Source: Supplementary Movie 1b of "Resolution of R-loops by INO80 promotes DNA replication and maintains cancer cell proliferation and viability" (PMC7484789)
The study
The authors ask how human cancer cells deal with R-loops (RNA:DNA hybrid structures formed during transcription), and what part the INO80 complex plays. One assay uses U2OS cells carrying a 256-copy LacO array in the genome, to which LacI-fused proteins bind, so that a chosen protein can be tethered at one site.

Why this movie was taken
It is the control condition, with LacI-eGFP tethered without any INO80 subunit; a companion pair of movies uses LacI-eGFP-INO80E. Cells were co-transfected with LacI-eGFP (marks the array) and RBD-DsRed, the RNA:DNA hybrid-binding domain of RNase H1 fused to DsRed, used as a live reporter of R-loops. This file shows the RBD-DsRed channel alone (red on black), so the array marker is not visible here. Single panel, live imaging in Z stacks every 6 min, begun 24 h after transfection. The file has 65 frames; whether every time point is included is not stated. No clock or scale bar is visible.

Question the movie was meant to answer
Where in the cells is the R-loop reporter signal found, and does its distribution or intensity change over time when only LacI-eGFP is tethered?

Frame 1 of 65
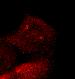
These are U2OS osteosarcoma cells, in which transcription makes R-loops: nascent RNA re-anneals to its template behind the polymerase and leaves the other DNA strand unpaired. Cells normally keep these hybrids short-lived, with RNase H enzymes digesting the RNA and helicases unwinding it; persistent hybrids can obstruct replication forks. RBD-DsRed carries only the hybrid-binding domain of RNase H1, so it should bind hybrids without cutting them. In other U2OS work, a single such domain on a fluorescent protein stained nucleus and cytoplasm diffusely and was richer in nucleoli (PMC10639055). Here LacI-eGFP alone occupies the LacO array, testing whether bound LacI, without an INO80 subunit, alters the reporter over time.

At the start, the cells differ widely in reporter level: an angular, spread cell is dim, while its neighbour across a dark gap is several-fold brighter. Transient transfection, which delivers uneven plasmid doses, probably explains this better than differing R-loop loads. In the dim cell RBD-DsRed is spread broadly, with two small brighter spots, and no nuclear boundary is clear yet. The companion view of this field (Movie 1a) shows the dim cell's single LacI-eGFP focus at the spot nearer its outer margin, so that spot marks the LacO array and lies in the nucleus. The other spot has no LacI-eGFP focus; it could be another hybrid-rich site, a DsRed aggregate or noise.

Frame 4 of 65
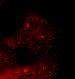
The dim cell keeps RBD-DsRed concentrated at the same two places: both small spots return in every frame, so noise, which I offered earlier for the second spot, is now an unlikely explanation. They shift slightly in a similar direction, as they would inside one moving nucleus, though stage drift would do the same. If successive frames are 6 min apart, they have lasted about 18 min. In other work a hybrid sensor at a single active gene fluctuated in cycles of about 30 to 60 s (PMC10639055), so a lasting focus at the array would probably need hybrids to be renewed, by transcription there or by slow removal. For the spot away from the array, a stable clump of tetrameric DsRed would look equally steady. Neither spot grows consistently so far; their brightness flickers from frame to frame.

The bright neighbour draws its margin back from the gap, and its signal weakens toward one end while a small bright area persists near that edge. Retraction or a change in cell thickness probably redistributes the reporter here. Nothing shows that its R-loop load has changed.

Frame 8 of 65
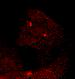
The dim cell pulls in the lobe of its body that reached along the gap. This lobe shortens step by step while the opposite side spreads outward, as in a slowly migrating cell with a retracting rear, which in other cells is usually driven by actomyosin contraction.

Both RBD-DsRed spots move with it and keep nearly the same spacing, while the neighbour's bright area moves away from them and the gap widens. Stage drift alone, which I left open earlier, therefore cannot explain the motion. LacI-eGFP places one spot at the array, inside the nucleus; the fixed spacing suggests that the other is in or on the same nucleus, though an aggregate held beside it could do likewise.

The spots have now lasted about 42 min if frames are 6 min apart. One changes shape and the other brightens somewhat, but change of focus could cause both, so a gain in hybrids is not established. The bright neighbour withdraws further and partly leaves the field, so its smaller visible signal need not mean fewer R-loops.

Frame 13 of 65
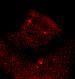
The neighbour stops withdrawing and advances again, so the widening I described was temporary. Its front moves back into the gap, carrying the bright area near its edge, now a compact body, steadily toward the dim cell. Renewed protrusion probably pulls this cell forward. Because the body travels with the moving margin, it looks more like a reporter clump or locally thick cytoplasm than a chromosomal R-loop site, though a nucleus near the edge is not excluded.

The dim cell becomes more triangular, and RBD-DsRed brightens along its outer edge facing away from the neighbour. A thicker or ruffling margin would collect diffuse reporter there without any new hybrids. Both spots persist with nearly unchanged spacing, now for about 72 min if frames are 6 min apart. The array spot lies close to the cell's visible margin yet still coincides with LacI-eGFP, so the nucleus must reach close to that margin. Its contrast over its surroundings is beginning to climb above that of the first frames, while the other spot changes little; more bound reporter or better focus could explain this.

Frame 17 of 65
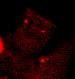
The dim cell pushes its body back toward the neighbour. Its near side extends and rounds out, reversing the earlier retraction of its lobe, and the two cells nearly close the gap at one end. RBD-DsRed along its outer edge fades by the next frame and returns only patchily, which fits a passing ruffle or thickening better than newly formed hybrids.

Both spots persist, for about 96 min if frames are 6 min apart, with nearly constant spacing while the cell body reshapes around them. The array spot, right at the visible margin, keeps gaining: its contrast is now about 1.6 times that of the first five frames, while the surrounding diffuse signal has hardly changed. LacI bound without INO80 is thus accompanied by a stronger reporter focus for the moment, through more hybrids, a change in focus or tighter packing of the array. The other spot fades and flattens, probably from changing focus.

The neighbour's bright body stays at its front, stretching briefly and then compacting again.

In the last frame, a far brighter body enters beside the dim cell, too suddenly for gradual reporter accumulation. It is probably part of a strongly transfected cell moving in or rounding up, not a surge of R-loops.

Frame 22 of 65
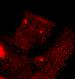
The neighbour now changes its direction of spread. It extends a broad lobe alongside the dim cell while its far margin pulls in, leaving a slanted, elongated body, probably through protrusion at one end and contraction at the other. A cleft opens beside its bright body, then narrows as that body stretches across it. The faint material beyond the cleft is therefore probably a separate thin cell; the companion view agrees, since that material carries diffuse LacI-eGFP and the neighbour shows none. The dim cell partly withdraws the side it had pushed forward, and the gap reopens.

RBD-DsRed along the dim cell's outer edge returns as a smooth band over the last two frames. Coming and going like this suits a ruffling or thickened margin better than hybrids. Both spots persist, for about 126 min if frames are 6 min apart. The array spot levels off at nearly twice the contrast of the first five frames, and its LacI-eGFP focus also looks somewhat brighter, so focus or array packing may contribute. The other spot changes shape without building up.

The very bright body stays in view and shifts only slightly, supporting a strongly expressing cell at the field's edge over a reporter surge. No new focus appears.

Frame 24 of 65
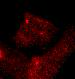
The neighbour fills in the cleft beside its bright body, so by the second frame that body sits within continuous, brighter cytoplasm instead of at an isolated tip. It also looks broader and less sharply bounded. Probably the cell has spread or thickened here, adding diffuse reporter around the body; a change in R-loops is not needed. Meanwhile the dim cell draws back its near side, opening the gap to the faint cell beyond, and extends a pointed corner toward the neighbour's lobe.

Both RBD-DsRed spots in the dim cell persist, for about 138 min if frames are 6 min apart. The line joining them tilts by about 6° while their spacing holds, as if they turn together on one rigid carrier. Since one spot is the chromosomal array, that carrier is probably the nucleus; an aggregate docked on it remains possible for the other spot. A fainter patch near the array spot is too weak to call a new focus. The outer-edge band fades again.

The very bright body recedes from view, supporting a cell moving at the field's edge.

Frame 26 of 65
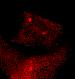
The neighbour now withdraws the lobe it had spread alongside the dim cell. The lobe shortens in both steps, while brighter cytoplasm gathers at the cell's other side, deeper from the gap. Contraction probably moves and thickens the cell body there. Its bright body loses its compact outline and blends into a broad bright band, with a spot re-forming farther back. That favours locally thick cytoplasm over the solid reporter clump I offered earlier, though a clump could have moved out of focus.

The dim cell stretches its far corner outward as its near side thins. Both RBD-DsRed spots persist, for about 150 min if frames are 6 min apart, and move together with nearly constant spacing. The marginal spot looks rounder and the other elongates, without sustained build-up. The faint patch beside the marginal spot has gone, so it was not a lasting focus. Weak interior areas appear only in the last frame, too briefly to identify a nucleus.

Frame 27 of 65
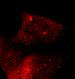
The neighbour continues to empty the lobe it had spread alongside the dim cell. This time the lobe fades across most of its width more than its edge recedes, while RBD-DsRed stays strong in an adjoining ridge that narrows to a blunt tip at the gap. Cytoplasm has probably drained from a thinning sheet into the thicker cell body, although a focus change could also dim the lobe. Losing diffuse reporter this way does not require any R-loops to be resolved. The compact spot within the bright region is absorbed into the ridge, which again favours thick cytoplasm over a solid clump.

The dim cell regains a cleaner triangular outline, and its weak interior areas look more even. A broad patch of RBD-DsRed between the two spots nevertheless stays slightly brighter than its surroundings, as it has so far at the same place relative to them, so a faint structure fixed within the nucleus is possible. Both spots persist, for about 156 min if frames are 6 min apart, with slightly wider spacing. They swap shapes: the array spot elongates and the other becomes compact. That reversal points to focus or image noise, not a change in hybrids.

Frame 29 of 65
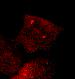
The dim cell pushes a rounded lobe into the gap, mostly in the second step, while its outer edge and both RBD-DsRed spots shift the same way. The neighbour's ridge narrows, then rounds off and pulls back from the gap. Because both cells move in one direction, stage drift may contribute, but the lobe advances farther than the spots, so local protrusion, probably actin-driven, is also at work.

Both spots persist, for about 168 min if frames are 6 min apart. They come slightly closer together and their joining line tilts by about 6° more, best read as the nucleus rotating or tilting, since the array is fixed in it. The array spot loses more than a third of its contrast as diffuse signal around it rises, and neither spot builds up.

Diffuse reporter again gathers along the outer edge, where uneven cell thickness explains it better than new hybrids. The weak patch between the spots is clear in both new frames, with a changing outline but an unchanged position relative to them; a nucleolus would sit like this.

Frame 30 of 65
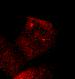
The dim cell shifts its body toward the neighbour, extending the near-side lobe into the gap while the pointed far corner pulls in. Both RBD-DsRed spots move the same way with almost unchanged spacing and no further tilt, as expected if the nucleus carries both. The lobe tip again advances clearly farther than the spots, so local protrusion adds to any whole-cell or stage movement. The neighbour's ridge draws back by a similar distance, so a gap remains.

RBD-DsRed strengthens along the outer edge, probably because cytoplasm thickens as that side retracts. Both spots persist, for about 174 min if frames are 6 min apart; the array spot holds its brightness, while the other flattens. The weak patch between them returns, rounder, and moves with them. It is probably a nuclear structure such as a nucleolus, though no nuclear marker is shown.

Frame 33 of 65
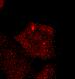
The dim cell redistributes its spreading: its lobe into the gap flattens, while it fills out an adjoining corner and pulls in its outer edge, becoming a broader polygon. The neighbour's broad ridge recedes and a narrower projection rises beside it, probably through coupled retraction and protrusion.

RBD-DsRed now outlines a dimmer interior surrounded by brighter cytoplasm, with the weak patch near its centre. The array spot, marked by LacI-eGFP in the companion view, lies at the rim of this area, so the dim interior is probably the nucleus, the array sits near its edge, and the patch is probably a nucleolus. A DNA stain would be needed to prove it. The other spot lies at the opposite rim, where a nuclear-edge site or a perinuclear aggregate is equally possible.

Their spacing holds, for about 192 min if frames are 6 min apart. The array spot brightens by the first new frame and stays bright through all three, while the other stays faint and becomes compact. This is a recovery to the level the array spot held a few frames earlier, which more bound hybrids, better focus or array packing could explain. A bright body enters at the field's edge only in the last frame, probably another expressing cell.

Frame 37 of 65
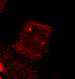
The dim cell shifts its mass toward the faint cell beyond it, drawing in the opposite side and becoming an elongated, blocky shape, probably through protrusion coupled to contraction at the rear. A pointed extension beside the array spot appears for one frame and is withdrawn. The neighbour shrinks to a narrow tip, then almost leaves view, so its reporter loss is no evidence of R-loop removal.

Both RBD-DsRed spots persist, for about 216 min if frames are 6 min apart. Their spacing holds while their joining line tilts back by about 8° as the cell body turns, again consistent with nuclear rotation. The array spot dims unevenly and becomes smaller, so the recovery I noted last time is only partly held; focus or a fluctuating hybrid load could cause this. It still lies beside the dim interior, with cytoplasm now spread beyond it, as expected for an array at the nuclear edge.

A very bright body appears at the faint cell's far side and strengthens over three frames, probably a strong expresser moving in.

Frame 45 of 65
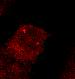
The dim cell rounds up while its body and nucleus move toward the faint cell on one side. A pointed corner on the trailing side extends briefly and is then drawn in, probably by actomyosin contraction. In the last two frames RBD-DsRed strengthens in the cytoplasm facing the faint cell. Thickening of a compacting cell, or overlap with the faint cell, explains this regional gain better than new hybrids, though continued reporter synthesis could contribute.

Both spots persist, for about 264 min if frames are 6 min apart. They travel with the body and keep nearly the same spacing even as its outline rounds, as sites on one nucleus would. Each flickers in shape and brightness, and neither builds up; the array spot runs on average below its earlier peak. The dim interior and its central patch are clearest shortly before the end, then less distinct, but the patch keeps its place between the spots, in keeping with a nucleolus.

The very bright body leaves view and another faint cell enters on the opposite side, so neither change reports R-loop loss or gain.

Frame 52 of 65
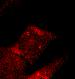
The dim cell reverses its rounding. It draws out a pointed corner toward the space its neighbour left, while its other side merges with the spreading faint cell, probably through renewed protrusion and contact.

From about halfway, a dim oval interior emerges within a brighter rim, then a central patch lasts through the final three frames. Its recurrence strengthens the case for a nucleus with a nucleolus, where rDNA transcription makes R-loops in other work, though no DNA marker confirms this. Both RBD-DsRed spots lie near opposite sides of the oval and keep their spacing, for about 306 min if frames are 6 min apart. They brighten briefly early on, then flicker, and one breaks into weak streaks; neither builds up.

Two broader patches strengthen along the pointed side and at the faint cell's border. They change shape and shift independently of the spots, fitting thickened or overlapping cytoplasm better than hybrids. The cell entering across the gap looks much brighter as more of it arrives, so this is no R-loop surge.

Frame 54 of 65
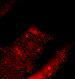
The cell that entered across the gap now spreads alongside the dim cell, lengthening in both steps into a narrow arm, probably by actin-driven protrusion. Its bright spot moves forward in the same direction and looks more compact by the end. It could be an aggregate or thick cytoplasm carried with the cell, so this is not evidence of a new R-loop site.

The dim cell slightly withdraws its pointed corner, while the broad RBD-DsRed patch along that side slides toward the adjoining corner and rounds up. The two small spots and central patch instead shift together the other way. This contrast supports moving cytoplasm for the broad patch and a shared carrier, probably the nucleus, for the others. The spots keep nearly the same spacing, for about 318 min if frames are 6 min apart, and the one that had broken into streaks becomes compact again, so it had not dispersed. Neither builds up.

The faint cell fills much of the cleft beside the dim cell, probably by spreading.

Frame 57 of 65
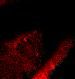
The dim cell gives up its pointed corner and shifts its mass toward the faint cell it touches, probably by actomyosin contraction on one side with spreading on the other. The corner retracts mostly in the first two steps. The neighbouring cells move in other directions, so stage drift does not explain this.

The broad RBD-DsRed patch at that corner shrinks and is almost gone by the end, while signal spreads along the side facing the faint cell. Thick cytoplasm flattening here and gathering there accounts for both, without R-loop loss or gain. The two small spots instead move together through the cell's retreat with nearly unchanged spacing, for about 336 min if frames are 6 min apart, again favouring a shared carrier. Neither builds up. The central patch shifts with them but blurs in the last frame, so its identity as a nucleolus remains a guess.

The bright cell opposite keeps advancing its arm, which becomes broader and blunter as its bright spot moves forward and merges into the surrounding signal, favouring thick cytoplasm over an aggregate.

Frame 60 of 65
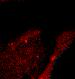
The bright cell opposite draws its arm into a thin stalk while its front fans into a broad lobe, probably protruding and spreading ahead while contraction and stretching thin the part behind. The stalk narrows through the interval, most obviously in the last two steps. Its bright spot edges back, compacts, then moves clearly forward along the stalk in the final step. This revives a carried reporter clump or a local cytoplasmic bulge, which I had discounted when the spot blurred; neither indicates new R-loops.

The dim cell gathers RBD-DsRed along its outer edge toward one corner, while the faint cell draws back part of its margin, again consistent with shifting cytoplasmic thickness. Both small spots persist, for about 354 min if frames are 6 min apart, with nearly constant spacing. The array spot brightens in the first two frames and dims in the third, so tethered LacI-eGFP still holds a reporter focus at the array but no lasting gain accompanies it in this interval. A speck at the border with the faint cell, clearest in the last frame, is too recent to call a new focus.

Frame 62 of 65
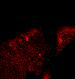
The bright cell's stalk thins until its spread front looks cut off from the part behind. In the first step it fades to a faint thread, and by the second a dark gap separates the front from the rear, which draws back to the edge of the field. Tension between an advancing front and a retracting rear could snap or drain such a stalk, but a tether too thin to detect may remain, and two cells parting cannot be excluded. The bright spot travels forward, then spreads along the front's edge, which again favours a cytoplasmic bulge over a solid clump.

In the dim cell, both RBD-DsRed spots move together with only slightly wider spacing, for about 366 min if frames are 6 min apart. The array spot, nearer the outer edge, becomes larger and brighter, mostly in the second step, while the other changes little. The edge signal around it breaks into patches, so local thickness or focus could explain the gain as well as more hybrids; earlier gains there did not last. The border speck blurs away, so it was no stable focus.

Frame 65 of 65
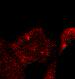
The dim cell rounds up and pulls in its lower margin step by step, widening the cleft below it, probably through contraction. RBD-DsRed gathers along that edge as cytoplasm thickens, and the dimmer oval interior with its central patch returns, probably the nucleus and a nucleolus.

The bright cell's front curls into a hook. Its spot becomes compact again, then slips back along the trailing tail, reviving a carried clump. The part below re-extends from the field's edge toward that tail; a surviving tether and two separate cells both remain possible.

Both small spots persist to the end, about 384 min if frames are 6 min apart, with nearly constant spacing and a slight tilt. The array spot dims, then recovers, ending about 1.6 times as contrasted as in the first frames but no stronger than it has been before. In this LacI-eGFP control the reporter focus at LacO thus lasts the whole movie and waxes and wanes without a one-way rise or loss, while the diffuse RBD-DsRed shifts mainly with cell shape.

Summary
Transcribing U2OS cells continually form and remove RNA:DNA hybrids. RBD-DsRed should bind hybrids without cutting them, over a diffuse unbound background. Here LacI-eGFP alone is tethered, so the movie tests the reporter's baseline.

Over 65 frames, about 384 min if frames are 6 min apart, the dim cell kept two small RBD-DsRed spots. The companion view of the same field (Movie 1a) shows LacI-eGFP at the outer spot from frame 1 to 65, so this spot is the LacO array; the other has no LacI focus. Spacing stayed nearly constant (within about 10%) while the cell protruded, retracted and rounded, and the line joining them turned by about 25° between frames 19 and 32. The array spot's contrast nearly doubled from frames 1-5 to 18-22 (by 126 min), stayed high to about frame 33 (192 min), fell to its starting level by frames 51-55 and partly recovered at the end. The other spot only flickered, weaker toward the end.

Broader reporter signal followed cell shape. It came and went along the outer edge, and gathered near the faint cell's border by frame 52 (306 min). Neighbouring cells differed greatly in reporter level, probably from uneven transfection. The bright cell drew out an arm that thinned to a thread by frame 61 and ended as a hook.

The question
This movie, read with Movie 1a, largely answers the question for one cell. RBD-DsRed lies in a broad pool across the cells, in a central nuclear patch and in two spots, one of them at LacO. When only LacI-eGFP is tethered, the reporter focus at LacO is present throughout; it rises and falls slowly, without progressive loss or one-way accumulation. Bleed-through is unlikely to make this focus, because a bright eGFP focus at the edge of the companion INO80E field has almost no DsRed signal. The slow rise may be partly focus or array packing, since the LacI-eGFP focus brightened slightly with it.

The movie cannot prove that the focus is hybrid rather than reporter held there in another way. In the INO80E companion, the reporter focus at the array is much weaker relative to its surroundings, but that is one differently expressing cell and cannot by itself establish an effect.

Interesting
1. The array spot and the second spot keep their spacing at opposite rims of a dim oval (frames 1-65). They probably share a nucleus that rotates. I am confident of this for the array and moderately so for the second spot, which could be a perinuclear aggregate. A DNA stain would test location; catalytically active RNase H1 would test hybrid content at both, and a hybrid-binding mutant would expose aggregation.

2. A weak patch sits at the same place between the spots throughout, detectable against its surroundings in every frame and clearest from frame 28. It is probably a nucleolus: a single hybrid-binding domain accumulated in nucleoli over diffuse nuclear and cytoplasmic signal in other U2OS work (PMC10639055). My confidence is moderate to high. A fibrillarin marker and RNA polymerase I inhibition would test this.

3. The bright cell's compact spot moves forward, spreads along the front, then recompacts and slips back along the tail (frames 54-65). It could be an aggregate or thick cytoplasm; I cannot choose. Co-expressing an inert cytoplasmic fluorophore would reveal thickness, and photobleaching would show whether the reporter exchanges.

